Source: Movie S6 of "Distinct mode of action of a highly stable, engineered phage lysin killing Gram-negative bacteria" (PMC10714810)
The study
The authors examine how 1D10, an engineered lysin, acts on the Gram-negative bacterium Acinetobacter baumannii. It has four modules: cecropin A (CecA, a peptide chosen to permeabilize the outer membrane), a short flexible linker, a cell wall-binding domain (CBD) and an enzymatically active domain (EAD) directed at peptidoglycan. They compare it with CecA alone and with versions lacking modules.

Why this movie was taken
It tests the truncated protein CecA-linker1-CBD, which lacks the EAD. A. baumannii RUH134 cells were washed in dilute buffer (20 mM HEPES-NaOH, pH 7.4), mixed with 2 µM protein and placed on an agar pad made with the same buffer, giving high intracellular turgor pressure. Single-panel, greyscale phase-contrast time-lapse; no fluorescent marker. The printed clock runs from 2 to 20 min over about 42 frames. Scale bar 5 µm. The treatment is known from the file caption, not from a label in the frames.

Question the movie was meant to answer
What, if anything, changes in the shape and phase-contrast appearance of the cells during exposure to the protein without its enzymatic domain, when and where?

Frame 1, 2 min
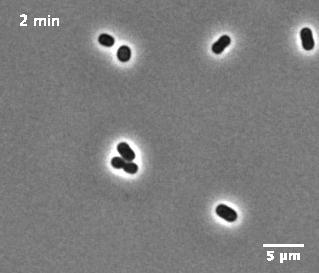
Acinetobacter baumannii is a Gram-negative coccobacillus whose envelope holds back considerable osmotic pressure. The inner membrane encloses a protein-rich cytoplasm, while the thin peptidoglycan layer and the outer membrane, stiffened by lipooligosaccharide bridged by divalent cations, share the mechanical load. In dilute HEPES, water tends to enter, so turgor tests every weak point. If the wall were cut, the inner membrane should bulge out or burst. If the membranes were permeabilized, solutes and protein could leak out and the cell would lose phase density with its wall, and so its shape, largely kept. CecA-linker1-CBD can in principle bind and disturb membranes and attach to the wall, but lacks the domain meant to cut peptidoglycan, so the movie separates these contributions.

At 2 min nearly all cells are intact short rods, roughly 2–3 µm long and uniformly phase-dark, meaning that they still retain dense cytoplasm. Several have a waist, most deeply the joined pair in the cluster, consistent with division under way when they were sampled. One cell of the upper pair is rounder and slightly paler inside than its neighbours. It may be an early responder that has begun to swell, but natural coccoid shape or a tilted rod could look similar. No blebs or ghosts are visible. Exposure began before this frame, so it is not a true untreated baseline.

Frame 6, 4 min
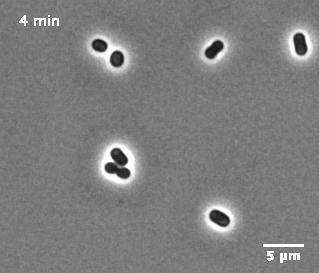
The cells keep their walls under load while their cytoplasm begins, faintly and unevenly, to lose optical density. From about 3 min the single rod in the cluster and the isolated rod below it develop slightly paler interiors, clearest toward one pole by 4 min. The smaller cell of the upper pair and the rod at the far right pale by a similar small amount, and the rounder cell also lightens a little. The joined pair and the waisted rod change least, and every cell keeps its basic outline and waist, without blebs or bursting.

Paling inside a preserved outline fits early membrane permeabilization, with some solute or protein escaping, or cytoplasm rearranging within the cell, better than wall cleavage. CecA is the likely agent, since a housefly cecropin makes *A. baumannii* permeable to propidium iodide and lets its cytoplasm leak (PMC4032720), but this movie cannot separate CecA's effect from the CBD's. The change is small and a slight focus shift could contribute, so it needs to persist and deepen. The rounder cell has not enlarged, which weakens the earlier suggestion of swelling.

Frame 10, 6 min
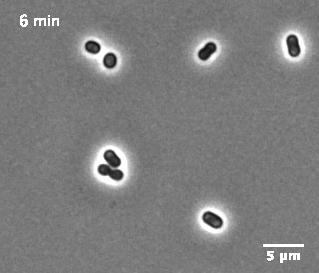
The cells' loss of optical density persists and spreads, while their walls still hold their shape. The rounder cell of the upper pair, the single rod in the cluster and the isolated rod below it now have visibly paler interiors inside a dark rim. The smaller cell of the upper pair and the rod at the far right, which had begun to lighten by 4 min, keep pace with them, whereas the waisted rod and the joined pair lighten less. In the longer rods the paling is strongest just inside the poles, with the middle still dark. Those differences make focus drift alone a weaker explanation, though it could still contribute.

The paling builds gradually over the two minutes, with no cell emptying abruptly. This suggests slow dilution or leakage of cytoplasmic contents through limited membrane damage, probably caused by CecA, rather than bursting. Much protein must remain, since every cell is still darker than the surrounding agar. No cell swells, bulges or lengthens and the waists persist, so there is no sign of wall failure. Phase contrast cannot tell which solutes are lost or whether turgor has already fallen.

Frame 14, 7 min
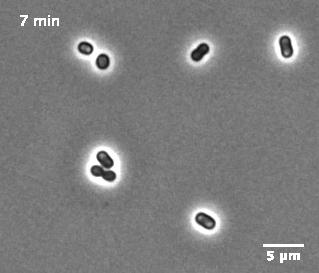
The cells continue to lose optical density, and the loss is now uneven within single cells as well as between them. The smaller cell of the upper pair changes most, becoming clearly paler over the minute, most of all in the end facing its rounder neighbour. In the far-right and isolated rods, paler zones lie in each half with darker material between, while the cluster's single rod pales mainly toward its outer pole. The rounder cell changes little further, and the waisted rod and joined pair stay darkest.

Leakage through permeabilized membranes still fits, but uniform dilution alone would not make such patches. The cytoplasm is probably also reorganizing: protein may be aggregating, or less dense nucleoid regions may be showing through, which could explain one main pale zone in a short cell and two in longer rods. Without a DNA or membrane marker, these remain guesses.

Outlines and waists persist without bulges, so the walls still appear to be holding.

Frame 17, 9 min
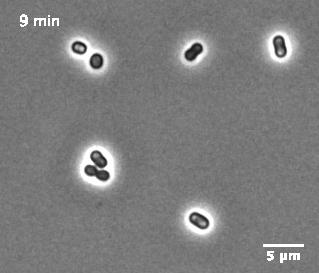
The most affected cells keep losing optical density while their walls hold, and the gap between responsive and resistant cells widens. The smaller cell of the upper pair changes furthest: its interior is now much paler, and by about 8 min a faint darker band seems to split it into two zones. That weakens my earlier idea of one pale zone per short cell, although the band is near the resolution limit. The far-right and isolated rods pale further toward their ends, and the cluster's single rod now lightens beyond its outer pole. The rounder cell, the waisted rod and the joined pair barely change.

Cells sharing the same pad therefore differ in how fast they respond, probably because of how much peptide each has bound or how its envelope is built. Gradual leakage with condensation of the remaining cytoplasm still fits. No cell swells, blebs or bursts, as expected if the peptidoglycan remains uncut.

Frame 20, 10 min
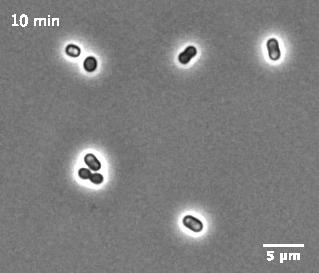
The four early responders keep losing optical density slowly inside intact walls, while the slower cells only begin to follow. The smaller cell of the upper pair remains the palest: its interior is now clearly brighter than the agar, but its dark rim and short-rod outline remain. The cluster's single rod pales more strongly near its outer pole, and the far-right and isolated rods pale further near both poles, with denser material between. Every cell looks duller in the last frame, which reflects a brief focus change, so the more even grey of those two rods there is not a real redistribution of their contents.

The steady course still suits leakage through permeabilized membranes rather than sudden rupture. In the joined pair the left-hand half begins to lighten around 10 min. The waisted rod remains the darkest, with only faint lightening, and the rounder cell changes little, so my early suggestion that it was a first responder now looks doubtful.

No cell swells, bulges or loses its waist. The peptidoglycan therefore appears to keep its shape-holding role, as expected without the EAD, although preserved shape cannot show that turgor persists.

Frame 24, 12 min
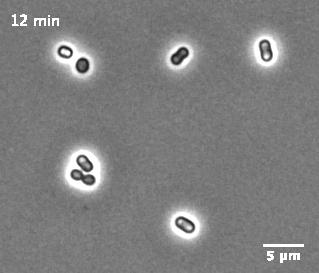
The smaller cell of the upper pair has now lost most of its optical density. From about 11 min its interior is almost white inside a dark rim of similar size, and the faint dividing band is gone. Leakage of much of its protein through permeabilized membranes fits, leaving an envelope whose wall still holds its shape; brighter than agar is partly a phase-halo effect, so it need not be empty.

The far-right and isolated rods have distinct pale zones near both poles, which have widened inward and left a narrower band of dense material mid-cell. The paling therefore advances from the poles toward the middle. Remaining cytoplasm may be condensing mid-cell, or nucleoid regions may be showing through.

The joined pair becomes greyer inside, its left-hand half more than its right, and the waisted rod develops a faint paler patch in each half. Their resistance was therefore delay. The rounder cell changes little over the same two minutes. The waists persist and no cell bulges or bursts, consistent with uncut peptidoglycan.

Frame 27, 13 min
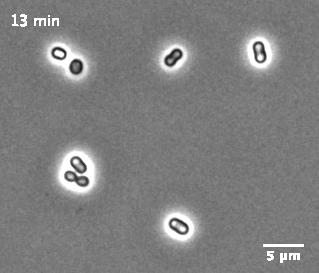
The waisted rod now clearly joins the cells losing optical density. By 13 min each of its halves has a pale zone brighter than the agar, with dense material left at the waist, the same arrangement as in the far-right rod. Its loss built up gradually from the faint patches seen at 12 min, which suits slow leakage rather than rupture. The rounder cell, still dark, is now the slowest to respond and probably retains more of its cytoplasm.

The smaller cell of the upper pair, already the palest, is now almost evenly white within its rim and keeps its short-rod outline. Its leakage may be nearing its end, although the display is close to its maximum there and is not a linear measure of remaining protein. The cluster's single rod is whitest at its outer pole, while its other half is lighter than before, with a weak darker band between. The recurring pattern of pale ends and a denser middle favours an internal cause, such as nucleoid regions showing through or protein condensing mid-cell, over membrane damage confined to one pole.

The joined pair also pales further. Waists persist and no cell bulges, so there is still no sign of wall cutting.

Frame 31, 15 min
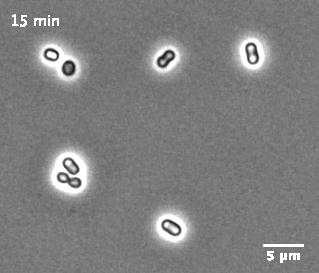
The late responders account for most of the further loss of optical density. The joined pair is paler inside, most clearly in its left-hand half, which strengthens the view that it was delayed rather than resistant. Its two halves, still linked by a deep waist, need not lose contents at the same rate. Separated cytoplasms would explain that, but this movie cannot show whether the septum is complete. The waisted rod's two pale zones also brighten, well beyond the agar by 15 min, while its waist stays dense.

The cluster's single rod and the isolated rod also lighten slightly and keep uneven interiors, while the far-right rod keeps a pale zone in each half with denser material at its waist. The smaller cell of the upper pair stays white within its rim, at the top of the display range, so further loss there would hardly show. The rounder cell is now alone in staying dark throughout, presumably with the most cytoplasm left.

No outline swells, bulges or breaks, which still fits membrane permeabilization, probably by CecA, without wall cutting.

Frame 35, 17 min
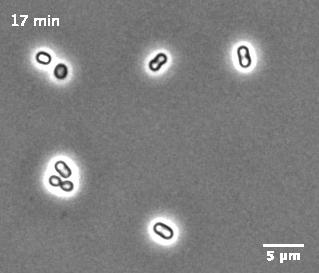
The rounder cell, the last to hold its density, now begins to lose it. Its centre, almost steady up to 15 min, rises from slightly darker than the agar to slightly paler by 17 min, inside a broad dark rim. Every cell in view has therefore responded, though at very different times. The waisted rod continues along its own course: the pale zone in each half brightens, more strongly in the lower one, with dense material left at the waist, as in the far-right rod.

The joined pair pales slightly further. The isolated rod's dense middle fades until its interior is almost evenly white, while the smaller cell of the upper pair stays white and unchanged. The staggered onset suggests that each cell crosses its own threshold of membrane damage, perhaps set by how much peptide it has bound, though that remains a guess.

The waists and outlines persist even in the palest cells, so loss of contents still proceeds without visible wall failure.

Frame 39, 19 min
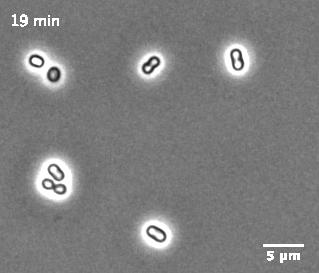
The cells continue to lose optical density slowly, and the late responders account for most of the visible change. The rounder cell's grey centre becomes distinctly paler than the agar by 19 min, so its late loss is sustained. It remains the darkest cell overall, with a broad dark rim, though its shape or orientation also affects its contrast. The waisted rod's two halves both become somewhat paler, while its waist stays denser. This supports a delayed response that, once begun, proceeds gradually, as leakage through limited membrane damage would. In the joined pair the right-hand half catches up with the left.

The isolated rod is now almost evenly white, the dense band in the cluster's single rod fades to a trace, and the far-right rod keeps only a greyer middle. The smaller cell of the upper pair stays white. These interiors are close to the top of the display range, so their apparent steadiness cannot show that loss has stopped.

All the cells shift together, which is stage or pad drift rather than motility. No cell swells, blebs or bursts, so even after extensive loss of contents the walls still hold shape, as expected without the EAD.

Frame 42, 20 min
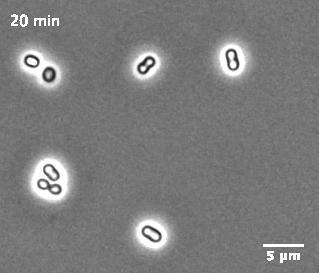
The rounder cell is still losing optical density at 20 min, while most other cells have almost reached a steady appearance. Its pale centre brightens further, continuing a rise that began after 15 min, so it too is probably leaking rather than resistant. The waisted rod keeps a pale zone in each half and denser material at its waist, both slightly paler. The other cells look nearly unchanged, and the smaller cell of the upper pair remains white within its rim, where the display can register little more.

Over the whole movie, every cell paled gradually, at staggered times, while keeping its rod or coccoid shape and any waist. The outer edges end a few percent closer together, but the dark rims do not draw together in the same way, so shrinkage is not established. The most economical explanation is that the protein, probably through CecA, permeabilizes membranes enough for cytoplasmic contents to escape, while the peptidoglycan goes on holding shape without the EAD. Without an untreated control or a leakage marker here, neither CecA's role nor the CBD's contribution is proven, and paling alone does not establish death.

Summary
*Acinetobacter baumannii* confines dense cytoplasm within membranes, while peptidoglycan and outer membrane bear turgor. At 2 min all cells are phase-dark. Faint paling begins around 3–4 min and is clear in five cells by 6 min. In the longer rods it starts near the poles and advances toward the middle. The smaller cell of the upper pair is nearly white inside from about 11 min. The joined pair pales mainly between 10 and 15 min, the waisted rod in both halves by 13 min. The rounder cell lightens slightly up to 6 min, stalls, and then pales steadily after 15 min. By 20 min every cell has a pale interior within a dark rim, and the isolated and cluster rods have become more even inside.

Rod shapes and waists persist without bulging or bursting. Gradual loss of cytoplasm through permeabilized membranes, probably caused by CecA, with the wall still holding shape, fits best. Halo, a brief focus change at 10 min and display saturation in the palest cells prevent reading brightness as protein content.

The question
Cells lose phase density progressively and at staggered times from about 3–4 min, while their basic shape persists. The 7 min frame shows uneven interior paling; 12 min shows the smaller upper cell nearly white beside its still-dark neighbour; 13 min shows the waisted rod responding, and 20 min shows the change in every cell. No bulge, bleb or rupture appears anywhere. In the companion movie of complete 1D10 in the same buffer, by contrast, small protrusions appear near mid-cell from about 3 min; with CecA alone, cells pale without visible protrusions. That comparison supports the EAD as the source of the bulges and the CecA module as sufficient for paling.

The movie answers the descriptive question clearly for these few cells, apart from the untreated state before 2 min and possible small size changes. It answers the mechanism only partly: without an untreated control or a leakage marker, the CBD's contribution, the identity of what is lost, and cell death remain unresolved.

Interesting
1. Neighbouring cells respond very differently: the upper pair's smaller cell is nearly white by 11–12 min, while the rounder cell only then resumes paling after 15 min. Peptide binding, envelope state or cell-cycle stage could set the threshold. The difference is clear, its cause unknown. A dark cell need not be intact: in hypo-osmotically shocked *E. coli*, some cells release GFP yet stay phase-dark (PMC3869158). Labelled protein plus propidium iodide, tracked in many cells, could test this.

2. In several rods paling spreads from both ends and leaves a narrowing dense band mid-cell; it fades in the isolated and cluster rods but persists at the waists of the far-right and waisted rods. Nucleoids showing through or condensing protein could explain it, as could optics at a waist. A cecropin does leave coagulated material in *A. baumannii* cytoplasm (PMC4032720). I am confident of the pattern, unsure of its origin. DNA and cytoplasmic-protein markers with focal stacks would help.

3. The cells' outer edges lie about 3–8% closer together along the length at 20 min than at 2 min, most in the joined pair and partly within the first few minutes. Elastic wall relaxation after turgor loss is possible, but the spacing between the dark rims does not shorten, so a shift of the apparent edge as contents pale is as likely. Membrane or wall labelling with osmotic-shock controls could decide.

